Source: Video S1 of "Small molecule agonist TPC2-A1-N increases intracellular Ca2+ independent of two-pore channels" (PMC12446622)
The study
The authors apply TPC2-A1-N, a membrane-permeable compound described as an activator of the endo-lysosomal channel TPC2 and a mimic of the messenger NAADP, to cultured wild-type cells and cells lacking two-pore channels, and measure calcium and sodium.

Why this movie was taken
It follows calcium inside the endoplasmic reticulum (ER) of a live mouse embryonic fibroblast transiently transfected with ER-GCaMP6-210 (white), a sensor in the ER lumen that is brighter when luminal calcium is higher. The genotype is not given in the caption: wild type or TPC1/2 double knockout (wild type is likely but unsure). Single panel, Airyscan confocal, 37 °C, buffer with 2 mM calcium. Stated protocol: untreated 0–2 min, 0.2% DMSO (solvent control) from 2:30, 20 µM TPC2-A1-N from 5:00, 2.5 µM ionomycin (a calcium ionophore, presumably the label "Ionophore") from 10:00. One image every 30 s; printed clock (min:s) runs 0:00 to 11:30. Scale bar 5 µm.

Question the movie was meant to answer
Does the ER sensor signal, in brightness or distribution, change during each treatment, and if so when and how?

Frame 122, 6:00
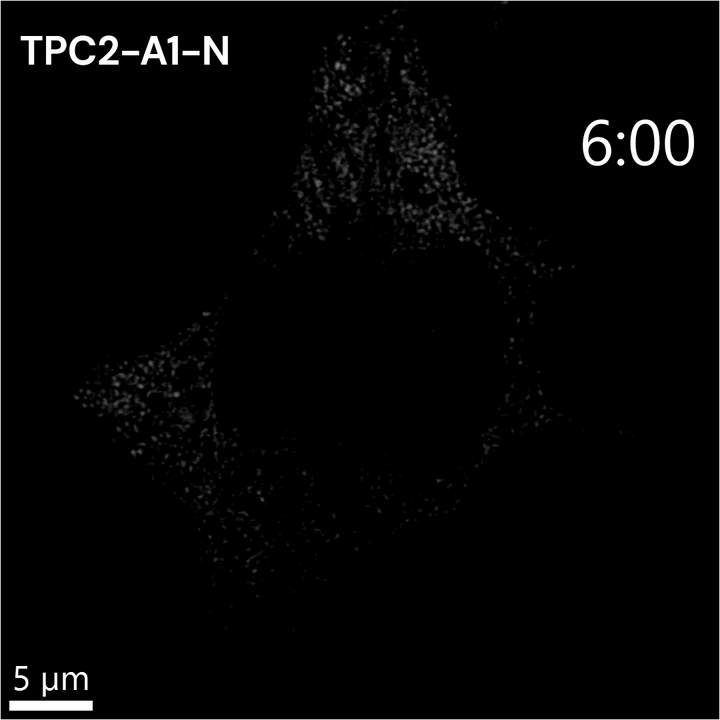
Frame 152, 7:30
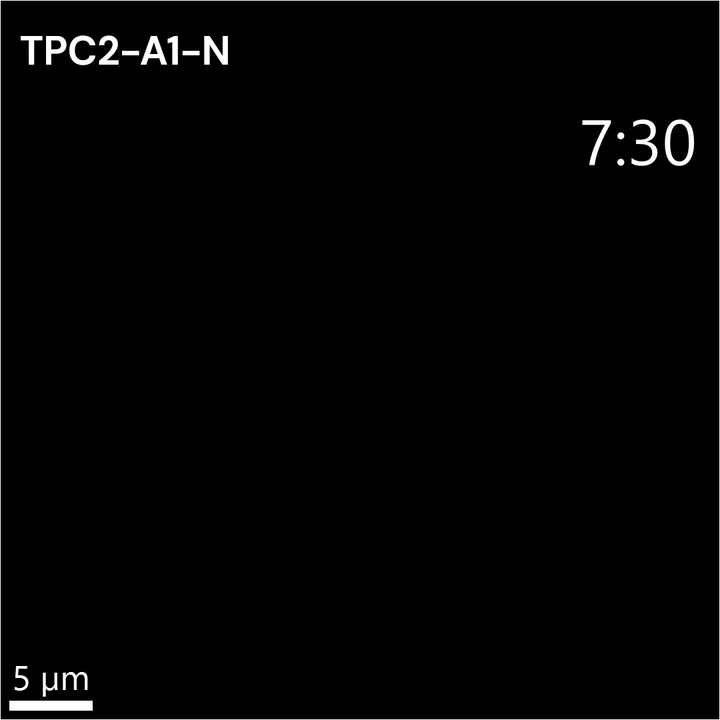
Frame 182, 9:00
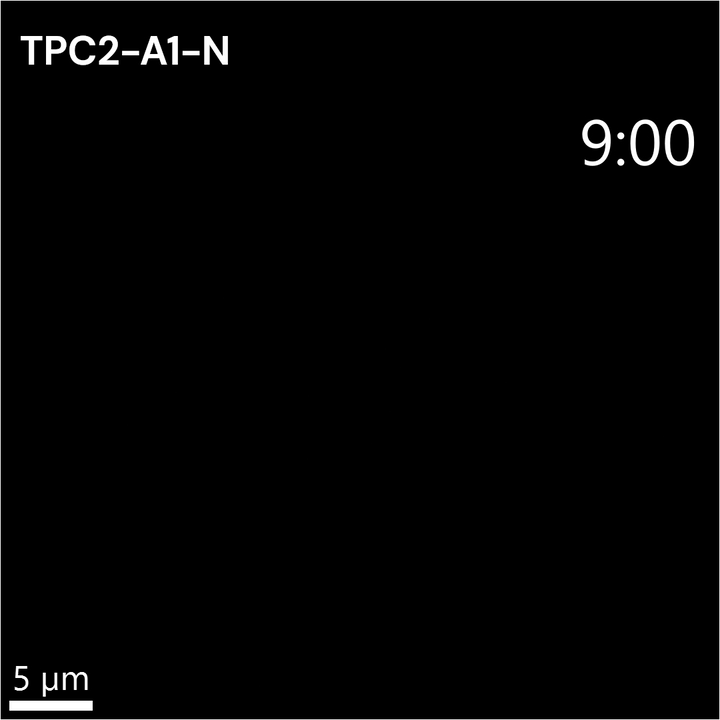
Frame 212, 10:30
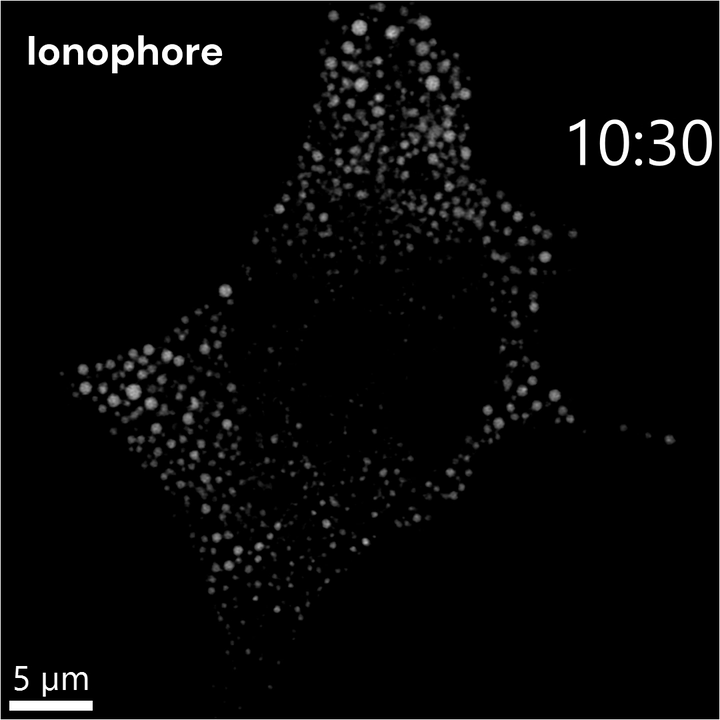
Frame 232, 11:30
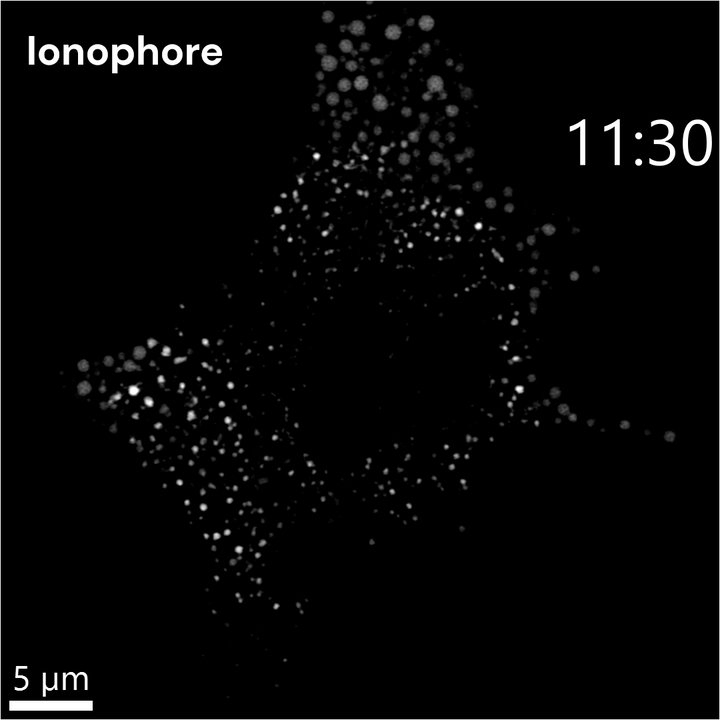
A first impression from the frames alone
After ionophore, ER vesicles split into two states: small and bright near the nucleus, large and dim at the periphery. Seen: at 10:30 the vesicles have fairly similar brightness. By 11:30 those around the nucleus and in the left lobe are compact and very bright, while those in the outer arm, left tip and right-hand processes stay large and dim. The boundary across the arm base is fairly sharp, and at the left tip the two kinds are close neighbours. Known: ionophore and calcium overload can vesiculate ER, but a uniform ionophore would not obviously create two spatially ordered states. Inference: water and ions may move in opposite directions in the two populations. Shrinking vesicles would concentrate the sensor and swelling ones dilute it, with separate calcium or pH changes on top. The sharp boundary suggests a switch-like event per vesicle or per cytoplasmic region.

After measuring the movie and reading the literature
Ionophore-made ER bubbles shrink and brighten regionally
In one fibroblast given a calcium ionophore, bubbles formed from the endoplasmic reticulum split by region: many nearer the nucleus shrank and brightened within 30 seconds, while many nearer the cell edge swelled slightly and dimmed, a pattern that three other filmed cells repeat only partly or not at all.

What would settle this is missing: no inert luminal or membrane marker, no z-stack, and only three distinct images after ionophore. Volume and mechanism are therefore inferred, and the claim is limited to one cell.

In that wild-type fibroblast the first reader's description is correct. Ionophore leaves the ER as round vesicles. At 10:30 brightness rises with size along one branch; by 11:30 there are two, one compact and bright, one large and dim. Tracking shows vesicles changing in place: 24 of 153, then 30 of 105, became compact and bright. They cluster beyond 2,000 shuffles and lie nearer the nucleus. The change began in the lower cell by 11:00, and more regions had joined by 11:30, so stages of one process fit better than two fixed kinds.

The order is not simply nuclear. Position down the image predicted the first interval better (0.86 against 0.80), and in the second interval nearness failed in the lower half (0.55). Nor is the split clean: about as many vesicles shrank and dimmed as shrank and brightened (33 and 29 of 126).

Sphere fits test concentration. Of strongly shrinking vesicles, 10 of 10 and 26 of 30 rose in concentration. Vesicles that did not shrink kept their sensor (53 of 61 and 23 of 32 near constant) far more tightly than shuffled pairs, so their dimming fits dilution by swelling. Shrinking ones kept only about 70%, with 8 of 30 near constant in the main interval. This partly supports the reader's inference of opposite volume changes; sensor loss, fission or calcium and pH changes must add to it. Brightening argues against focal slices, and outer-arm edges stayed sharp.

Other cells repeat it poorly. The second wild-type cell has vesicles that shrink, with weak centre bias in 2 of 5 intervals and poor sensor retention; its compact vesicles were not the next to vanish. The two knockout cells have no large round vesicles and no centre bias. Two cells per genotype cannot show a genotype effect.

The paper prints the pattern in Fig. 5E without describing it. Fig. S10 could not be displayed. The nearest opened paper shows ionomycin fragmenting neuronal ER, and ER fission sometimes spreading as a wave. What remains as new is regional shrinkage and brightening after fragmentation.

Verdict: a real pattern in one cell, best read as stages of ER breakdown under a harsh ionophore treatment following TPC2-A1-N. The trigger is unknown.

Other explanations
1. Focal slices or defocus (7%). For: single plane; lower-cell sharpness not measured. Against: a slice off the equator looks smaller but not brighter (26 of 30 shrinkers brighter); outer-arm edges unchanged.
2. Raster-scan timing (3%). For: dim upper arm, bright lower cell, and AUC 0.86 for row in the first interval. Against: both kinds share rows at left tip and right side; the arm boundary is not horizontal.
3. Calcium or pH change as the main cause of brightening (20%). For: single-wavelength calcium sensor; totals not conserved in shrinkers. Against: size changes too; swelling vesicles keep their total.
4. Fission, mismatching or replacement by neighbours (15%). For: 30 s gaps, 314 of 484 matched; median total 0.67. Against: isolated vesicles followed in place; totals in kept vesicles are far tighter than shuffled.
5. Bleaching of the dim group (7%). Against: dimming is matched by growth.
6. Two fixed ER subtypes (15%). For: the outer arm never switched in the film. Against: new regions switch between images, but there are only two intervals.

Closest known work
Nearest opened: PMC2668765 (passages). Ionomycin (5 µM) or NMDA fragments neuronal ER into isolated vesicles, sometimes as a gradual distal-to-proximal wave; it cites ER fission by calcium in non-neuronal lines. Same: ionophore, vesicles, occasional wave. Left as new here: after fragmentation, regional shrinkage and brightening of vesicles beside slight swelling, in one fibroblast.
PMC11633230 (opened, passages): toxin-driven calcium influx fragments ER and mitochondria in HeLa before membrane permeabilisation. Same: calcium overload and ER vesiculation. Differs: no bright/dim populations in the passages read.
PMC11069511 (search result only): hypotonic swelling makes giant ER vesicles.
PMC3377674 (search result only): ionomycin causes structural change in starfish oocytes.

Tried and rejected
- Centre-first as a general rule: not supported. Clear in 1 of 4 cells, weak in a second (2 of 5 intervals), absent in both knockouts. I withdraw it from my earlier title.
- Near-conserved sensor in shrinking vesicles: not supported (medians 0.74, 0.67 in S1; 0.55, 0.38 in S3). Log slope of concentration on radius was -1.5 to -2.2, not -3, and selecting by radius biases it.
- Compact vesicles as next to vanish in S3: AUC 0.29-0.42, against.
- Centre-outward loss of signal: ring averages support it in S2; S3 is patchy; in S4 both centre (0.01) and the outermost ring (0.01) were dark at 18:00 while 16-20 µm held 0.57, so it is mixed; uninformative in the main movie.
- Size as cause: weak. Saturation and held frames: minor or handled. Scan timing and outer-arm defocus: not supported.

